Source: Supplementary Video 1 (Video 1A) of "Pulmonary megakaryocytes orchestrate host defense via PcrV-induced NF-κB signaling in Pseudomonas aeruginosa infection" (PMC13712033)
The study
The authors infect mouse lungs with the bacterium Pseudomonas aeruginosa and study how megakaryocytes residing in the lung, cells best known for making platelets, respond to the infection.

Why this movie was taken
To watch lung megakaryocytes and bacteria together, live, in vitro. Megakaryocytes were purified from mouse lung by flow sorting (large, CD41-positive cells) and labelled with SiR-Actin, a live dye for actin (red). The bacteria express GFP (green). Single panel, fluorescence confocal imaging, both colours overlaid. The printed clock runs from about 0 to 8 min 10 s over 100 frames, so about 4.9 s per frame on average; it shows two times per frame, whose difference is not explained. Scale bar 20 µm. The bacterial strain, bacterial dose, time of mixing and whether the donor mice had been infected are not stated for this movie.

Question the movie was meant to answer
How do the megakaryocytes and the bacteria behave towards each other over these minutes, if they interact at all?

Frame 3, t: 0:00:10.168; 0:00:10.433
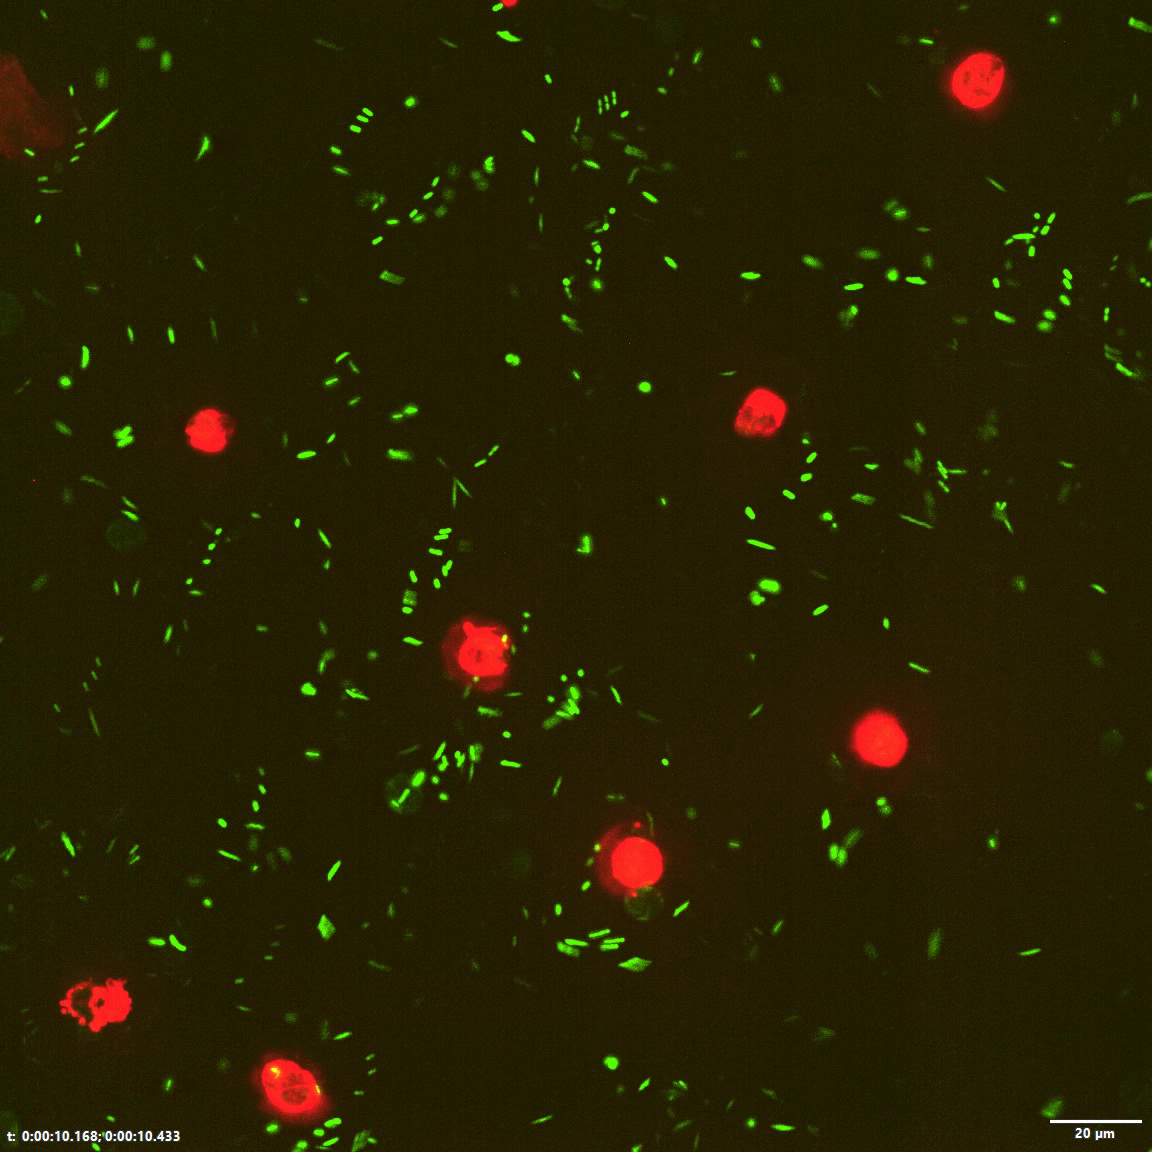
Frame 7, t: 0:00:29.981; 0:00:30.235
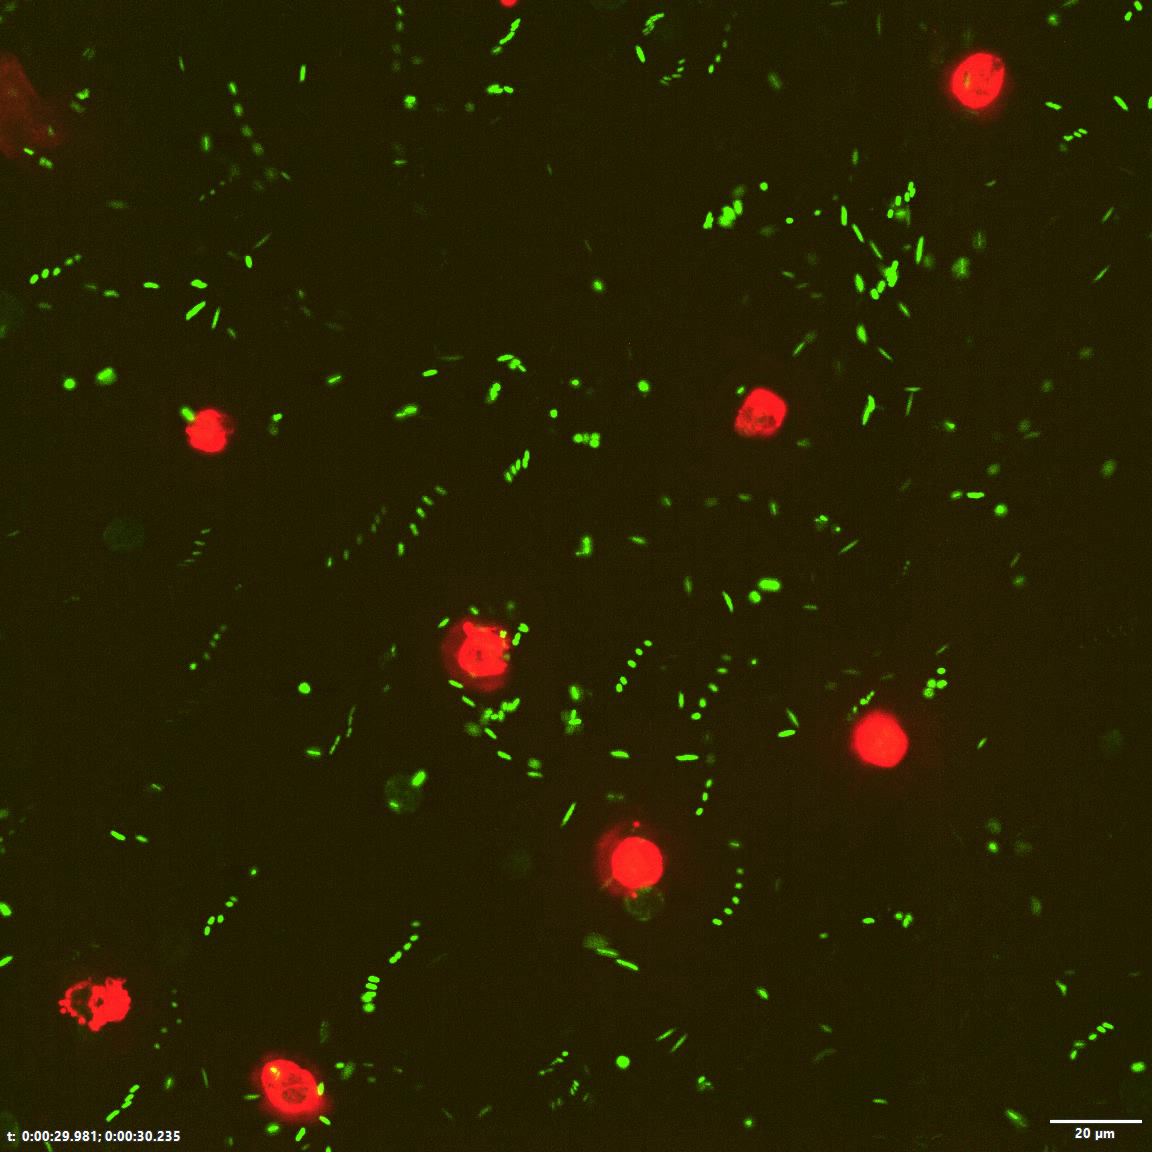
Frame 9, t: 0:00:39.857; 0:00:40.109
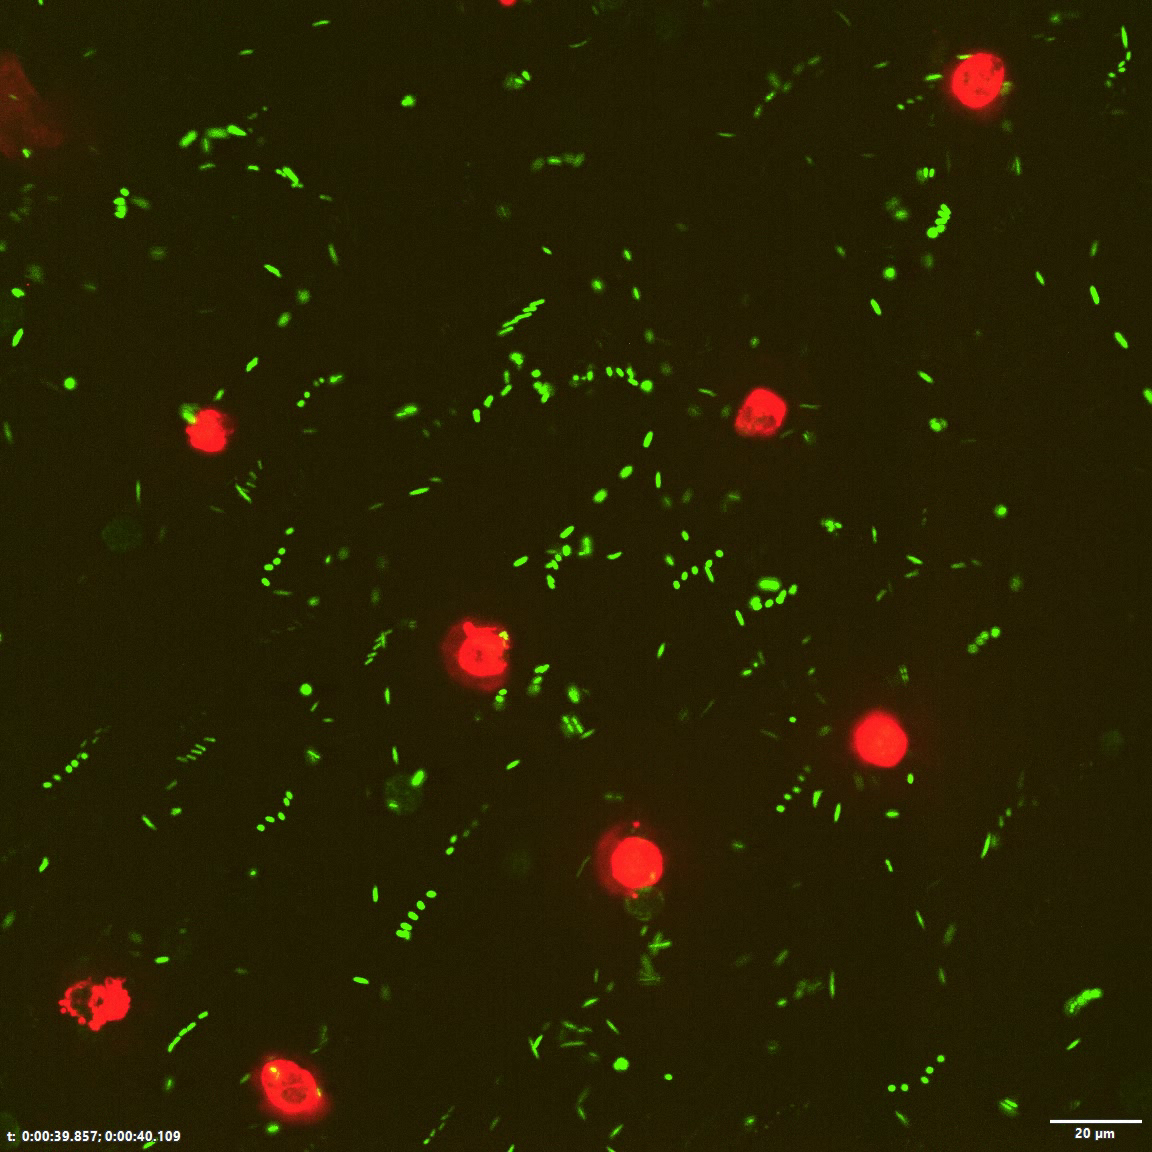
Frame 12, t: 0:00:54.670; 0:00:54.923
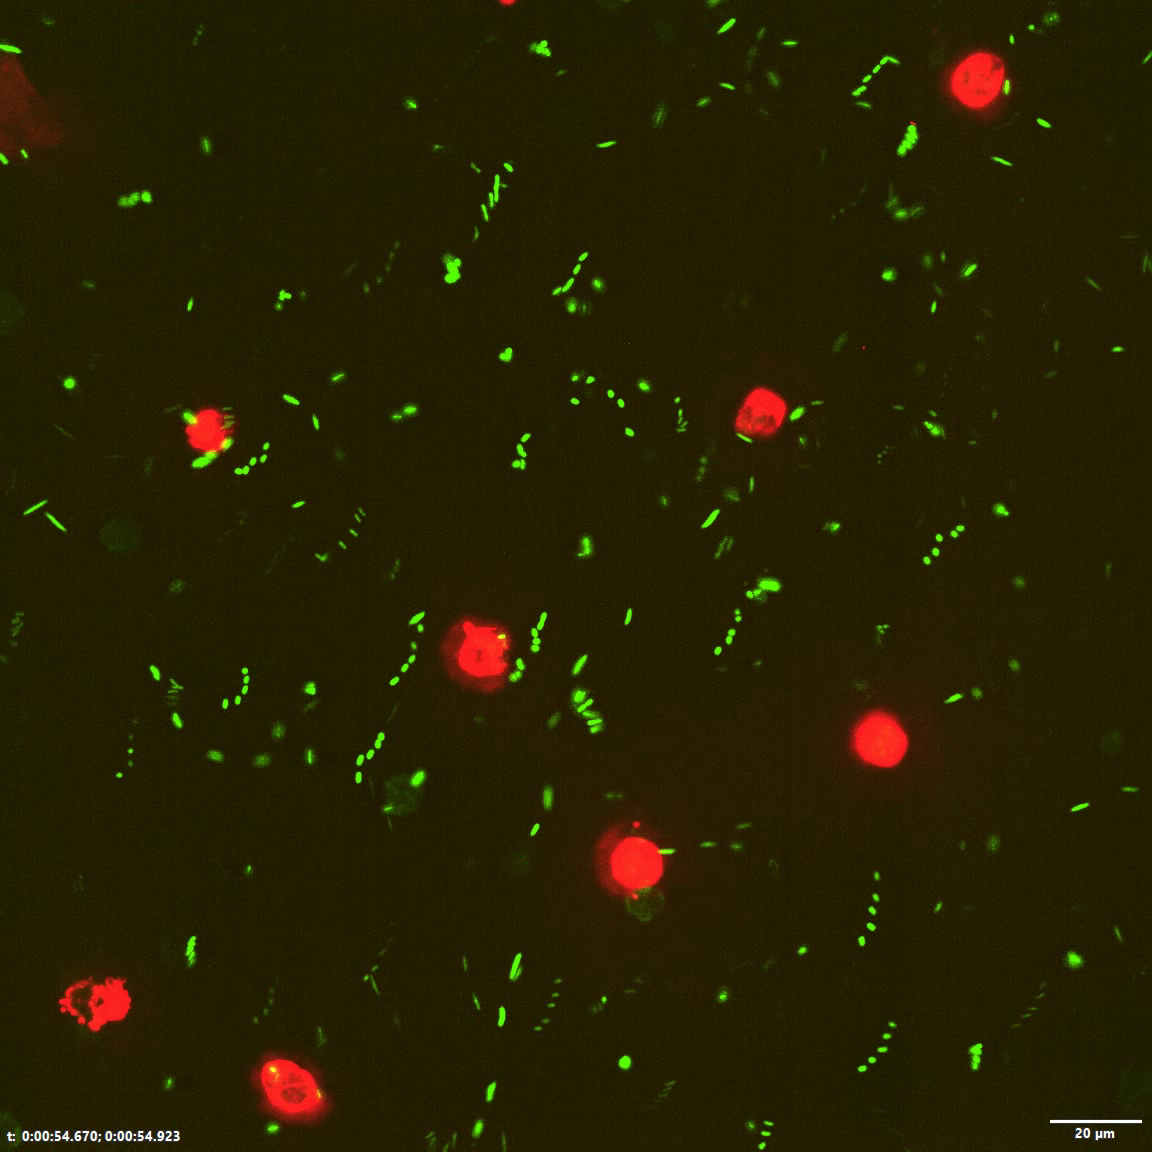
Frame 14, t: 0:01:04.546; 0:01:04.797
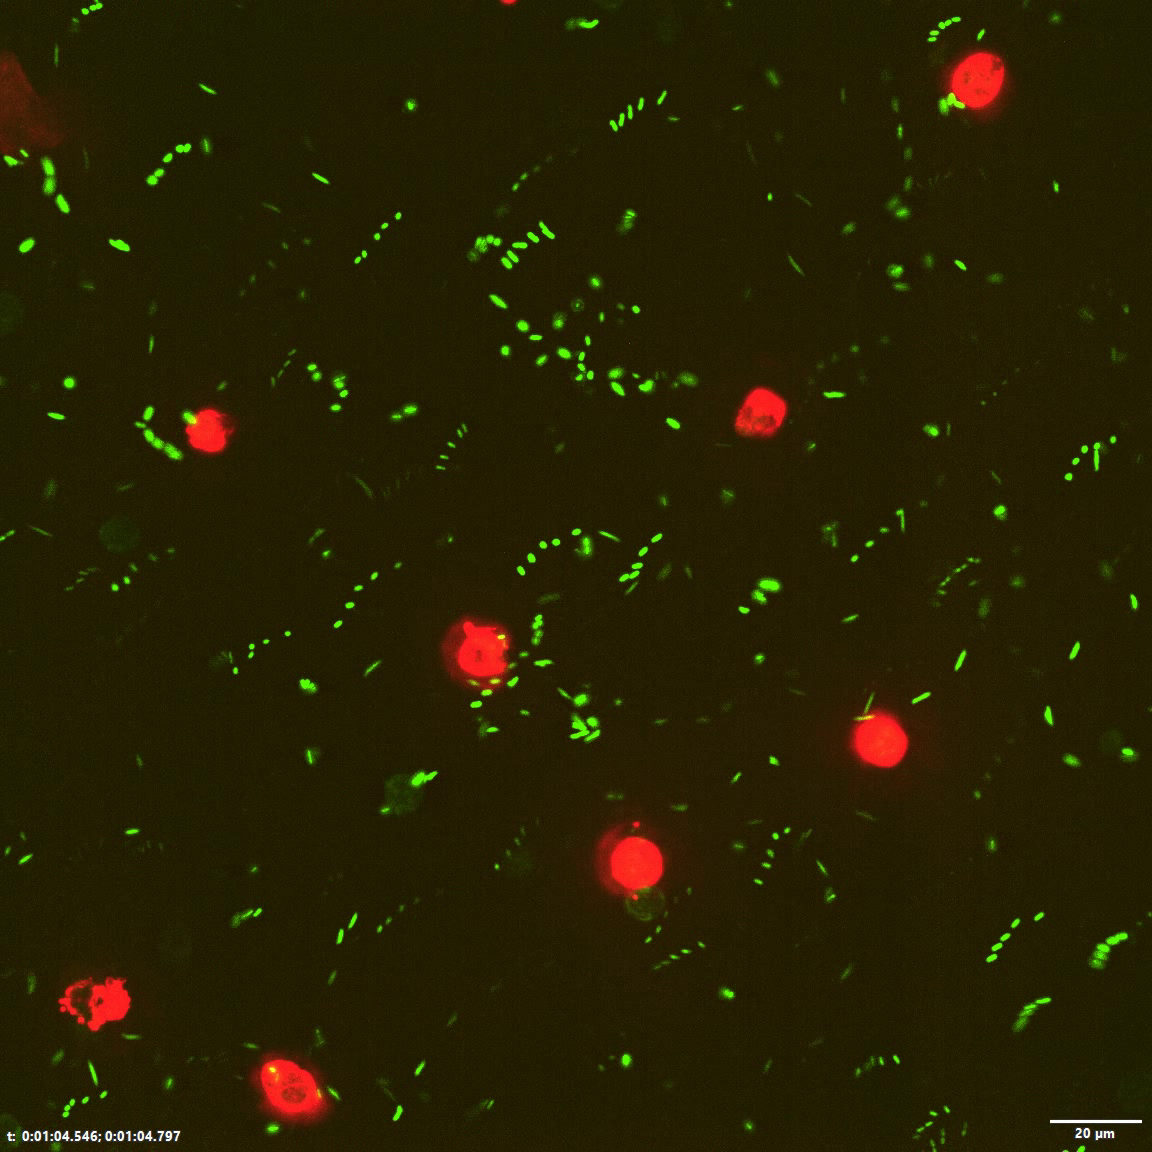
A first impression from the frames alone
One rod settles inward and stays for about 8 min while neighbouring rods leave the same cell. Seen: a GFP rod arrives by about 15 s, swings, and its overlap with SiR-Actin rises from roughly a quarter to about 70% over the next 90 s. It then holds through flow surges while many visitors leave within seconds. No clear cup appears. Inference: this is the best candidate here for slow or cup-poor engulfment by a megakaryocyte. One-pole attachment followed by tipping onto the surface would look the same. The site specificity suggests a local receptor patch or a particular bacterial adhesin state.

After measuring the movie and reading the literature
Bacterium sticks to megakaryocyte; engulfment not shown
In one of one such events, a bacterium stuck end-on to a lung megakaryocyte for about eight minutes, moved slightly inward and tipped against the cell edge, but the movie cannot show that it was swallowed and it swung partly back out in the last two frames.

The deciding test, whether the bacterium is inside or outside, cannot be run on this film. What follows is one event on one cell.

A green rod reaches the upper-left edge of the left megakaryocyte in frame 4 and is there in all 97 remaining frames. Of 17 green tracks on this cell, 16 lasted one frame. The first reader's contrast between one resident and many visitors is right. The overlap with red also rises, from about 0.1 to 0.6 by frame 25 and 0.69 at frame 45, but it slips to about 0.5 and ends at 0.26.

The rod moves in two ways. Its inner end first shifts inward, about 0.9 micrometres between frames 8 and 10 and a little more by frame 22. Then that end stays nearly still while the rod turns from 49 to about 5 degrees. Laid on the cell as it looked before arrival, the same rod outlines overlap it by 0.15, then 0.45 after the shift, then about 0.7. So the cell need not have changed shape. This does not prove that the rod stayed outside, because a rod sliding into an unchanged cell would give the same numbers.

Red signal does not build up at the top or right of the rod. It rises briefly on the left in frames 10-16, and the base is saturated. With no known engulfment in the film as a positive control, this negative is weak.

The best pointer comes at the end. In frames 99-100 the rod swings back to 20 and 26 degrees, while the lower cell body at frame 99 and a rod on another cell stay still. I infer that it was still free at its outer end. This rests on two frames, and steps of similar size occur at frames 36, 65-66 and 72, two of them with a visitor nearby.

Five of eight cells hold a long green resident. On one, a signal overlapping actin vanished after 29 frames, by leaving or defocusing. Overlap and long stay alone are therefore weak evidence of uptake.

I put external end-on attachment at about 75% and some form of engulfment at about 15%. The cause of the movement is untested; flow could not be measured.

The paper calls this film direct visualisation of phagocytosis. For this rod it shows capture. The paper's separate 24 h evidence was not re-examined, and Fig 3J could not be opened. Nearest known work shows a few P. aeruginosa held on epithelial cells and binding separable from uptake in macrophages. Only the host cell is new.

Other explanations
1) Slow or cup-poor engulfment, complete or partial (about 15%). For: inward shift, 97 frames of stay, transient left-side red, saturated base. Against: swing-back, outer end at or outside the red edge, no lasting red gain on measurable sides.
2) Rod stuck to glass or lying above or below the cell edge (about 7%). For: many green objects sit on the background and depth is unknown. Against: it arrives end-on at the edge.
3) Drift or colour bleed as the whole account (about 3%). Pure green pixels carry red up to about 93, but the frozen-image overlap has no such bleed; host drift was 0-0.4 px to frame 70 and up to 1.5 px later.
4) Dying host cell as the reason for binding: may combine with any of these. Red area fell 25% here but 3-51% in the others except low (1%); no death marker.
5) Receptor patch or special bacterial state: untestable from one rod at one site; long residents on 5 of 8 cells speak against a unique cell, not against a patch.

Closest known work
Passages opened:
PMC4816407, nearest: PAO1-GFP and PAK-GFP filmed on airway epithelium; random swimming, a few immobilised on dead or live cells at wounds, infrequent without pili. Same: few held among many passing, minutes. Differs: epithelium; no single-rod tipping.
PMC3174259: live imaging of GFP P. aeruginosa PA14 with macrophages under flow; swimming bacteria accumulate, non-swimming ones pass; binding is measured on cytochalasin D-treated macrophages. Same: binding and uptake are separable. Differs: macrophages, populations.
PMC7042694: most P. aeruginosa landing on a surface detach; pole-attached tilt depends on pili and flagellum. Differs: abiotic surface.
PMC5158079: P. aeruginosa adheres to apoptotic and necrotic cells.
PMC9374440: CXCR4-high megakaryocytes phagocytose bacteria; no such single-rod film found in the passages.
PMC12653910 (review): MKs internalise E. coli; P. aeruginosa is toxic to MKs.
Left as new: only the host cell type and one frame-by-frame event.

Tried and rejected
First crops were at wrong coordinates. Rod angle against flow direction: attempted, only 1 usable frame, so untested. LL counterexample: green detected in 25 of 29 frames 23-51, overlap 0.31-0.97, gone at 52; its area (116-315 px at a lower threshold) varies, it may be several bacteria, and its loss may be departure or defocus, so it is only a caution. LL2 orientation in frame 98 is a passing object. Cell shrinkage as death evidence rejected. Actin-gain test has no positive control, since no clear engulfment is known in this film, so its negative counts little. My first draft called the movement a pivot and engulfment unsupported; both were too strong.

